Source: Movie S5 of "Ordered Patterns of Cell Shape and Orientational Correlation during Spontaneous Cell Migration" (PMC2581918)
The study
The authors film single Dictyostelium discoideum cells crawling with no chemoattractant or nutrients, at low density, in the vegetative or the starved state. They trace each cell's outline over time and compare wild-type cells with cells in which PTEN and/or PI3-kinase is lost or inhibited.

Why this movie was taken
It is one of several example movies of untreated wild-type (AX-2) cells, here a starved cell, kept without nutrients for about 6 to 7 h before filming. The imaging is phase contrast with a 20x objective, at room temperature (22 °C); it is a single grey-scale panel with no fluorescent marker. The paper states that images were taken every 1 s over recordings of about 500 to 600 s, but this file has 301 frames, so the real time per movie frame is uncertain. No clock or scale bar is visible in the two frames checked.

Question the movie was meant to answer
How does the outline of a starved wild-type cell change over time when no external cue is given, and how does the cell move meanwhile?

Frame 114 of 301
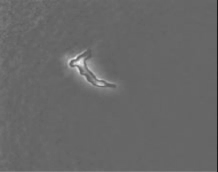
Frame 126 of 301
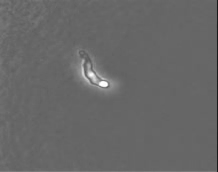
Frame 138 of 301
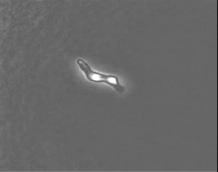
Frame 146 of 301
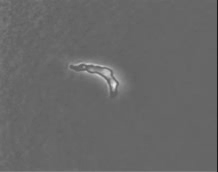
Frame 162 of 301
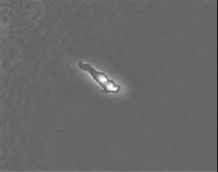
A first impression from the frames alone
The whole cell reverses its curvature, with both ends moving to one side and the middle to the other. At frames 121-129 the body is a crescent. By 138 it is nearly straight, and by 146-155 it is an arch curved the opposite way. Compared by eye across 138 and 146, the tail tip and the front tip both shift toward the new concave side while the mid-body shifts toward the convex side. The notes treat the front turn and the tail swing as separate events. A single body-wide bend would explain both, as expected if a weakly attached cell is bent by uneven cortical tension or by the turning front and its parts move in balance. This suggests that some turns are whole-cell mechanics rather than only a new pseudopod. Independent remodelling of the tail and front could look the same.

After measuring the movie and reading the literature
Crawling amoeba flips its bend, front first
Once in this movie a slender starved amoeba changed from one crescent to the opposite one while its middle slid sideways and its ends moved the other way, but the new bend began at the front, and the sideways slide was not found in five other bend reversals tested.

The tests that would settle the cause, substrate contact and contractility, cannot be made in this phase-contrast movie, and the most interesting part did not repeat: a sideways-sliding middle appears in 1 of 6 bend reversals measured in two cells.

The single event is real. A starved wild-type amoeba changes from a crescent at frame 132 (midpoint offset -21% of body length) to the opposite arch by 148 (about +22%), crossing zero at 140. The background does not move and no frame repeats. Between 138 and 146 the tail moves +7.5, the middle -7.7 and the front +5.6 pixels in the fixed image frame. The middle is not growing on one flank only: both flanks shift the same way, by 7 and 12 pixels, or 8 and 6 in a second run. That counts against a fixed middle with two independently remodelled ends, for this event.

The timing breaks the single-bend reading. The front third loses its old curvature at 134 and reverses while the rear third becomes more bent, 38 to 53 degrees; the rear reverses only at 141-142. Raw frames show the S-shape between. Front and rear bends correlate at 0.32 without delay and 0.89 with the rear 8 frames late. Surrogates give p = 0.017, but for a window chosen after seeing the event. By the first reader's own criterion, a synchronous bend is refuted here.

Of two other starved wild-type cells measured, the oscillating one (S6) has three reversals with the rear trailing by 5 to 15 frames, yet its mid-body flanks do not slide together. The elongating one (S4) has none, although it too gives weak positive lags in two of three windows. Front-first order may therefore be common, while the slide is a single case. Mutant cells were too stubby or branched to test.

My reading, inferred, is that a new pseudopod turns first, then pulls a weakly attached middle across while the rear pivots. Active bending in the late phase remains open.

The source paper reports outline rotation and oscillation about the centroid and that cells turn with their deformation; in the text read, Figs 1-7 and Fig S5 I found no midline curvature, lag or sliding. Driscoll and colleagues already described curvature travelling from front to back, stationary on the surface in attached cells but moving and swinging in unattached ones (PMC3305346). What is left is one whole-axis example with mid-body slippage in a crawling cell: a modest new case of a known kind.

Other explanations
1. Single synchronous whole-body bend from cortical tension (about 10%): for it, simultaneous opposed motion in 138-146; against it, front crosses zero 7-8 frames earlier and the rear bend rises meanwhile.
2. Independent remodelling of tail and front with a fixed middle (about 10%): against it, both mid flanks shift together by 6-12 px in two runs. It remains a fair reading of the S6 reversals, where the mid flanks hardly move.
3. Body flows along the path laid by its front, side bends fixed to the substrate, as in adherent cells of PMC3305346 (about 10%): explains the order, not the slide here; also fits S6.
4. Self-propagating curvature wave as in non-adherent or cliff-edge cells of PMC3305346 (about 10%): fits order and movement over the substrate; not separable from passive pulling here.
5. Drift, duplicates or segmentation: drift and duplicates excluded; tip clipping affects end values only.

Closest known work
Nearest: PMC3305346 (Driscoll 2012; opened). Same: Dictyostelium curvature peaks start at the front, alternate sides and travel rearward; cliff-edge cells swing and non-adherent cells carry bends that move over the substrate. Differs: boundary bumps, not a midline; bumps of adherent cells are stationary on the surface. Left as new: one whole-axis reversal with a sideways-sliding middle in a crawling cell.
PMC3212573 (Van Haastert 2011; opened in part). Same: pseudopods become side bumps, fixed in attached cells, rear-moving in suspended ones; low-adhesion cells glide. Differs: no whole-axis bend reversal in the passages read.
PMC3310873 (zig-zag pseudopod model) and PMC2864235 (skeletonization): abstract openings only, not opened.

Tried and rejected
Intensity threshold and plain ridge fill failed as segmentations; watershed used. Two runs on the other movies failed technically and are no evidence.
Went against my reading: the mid-flank slide is absent or unclear in the S5 events 186-198 and 277-287 and in all 3 S6 events. In S5 188-196 the points were not opposed as described (-19.0, -9.1, -0.4, +2.7, +4.0 px); in 279-285 the end jumps by 16.7 px; both are branched stretches. Frames 150-154 show tail -2.9, mid +3.1, front +2.6 px. S4 also gives positive lags in 2 of 3 windows, with low r. S6 lags of 14-15 lie at or near the search limit of 15. The surrogate median of the best correlation is already 0.66.
Frames 215-255 of S5 (no bow reversal flagged): r -0.30 at lag 0, 0.71 at lag 16; front assigned by direction of motion; agrees with front-first but was not tested with surrogates.

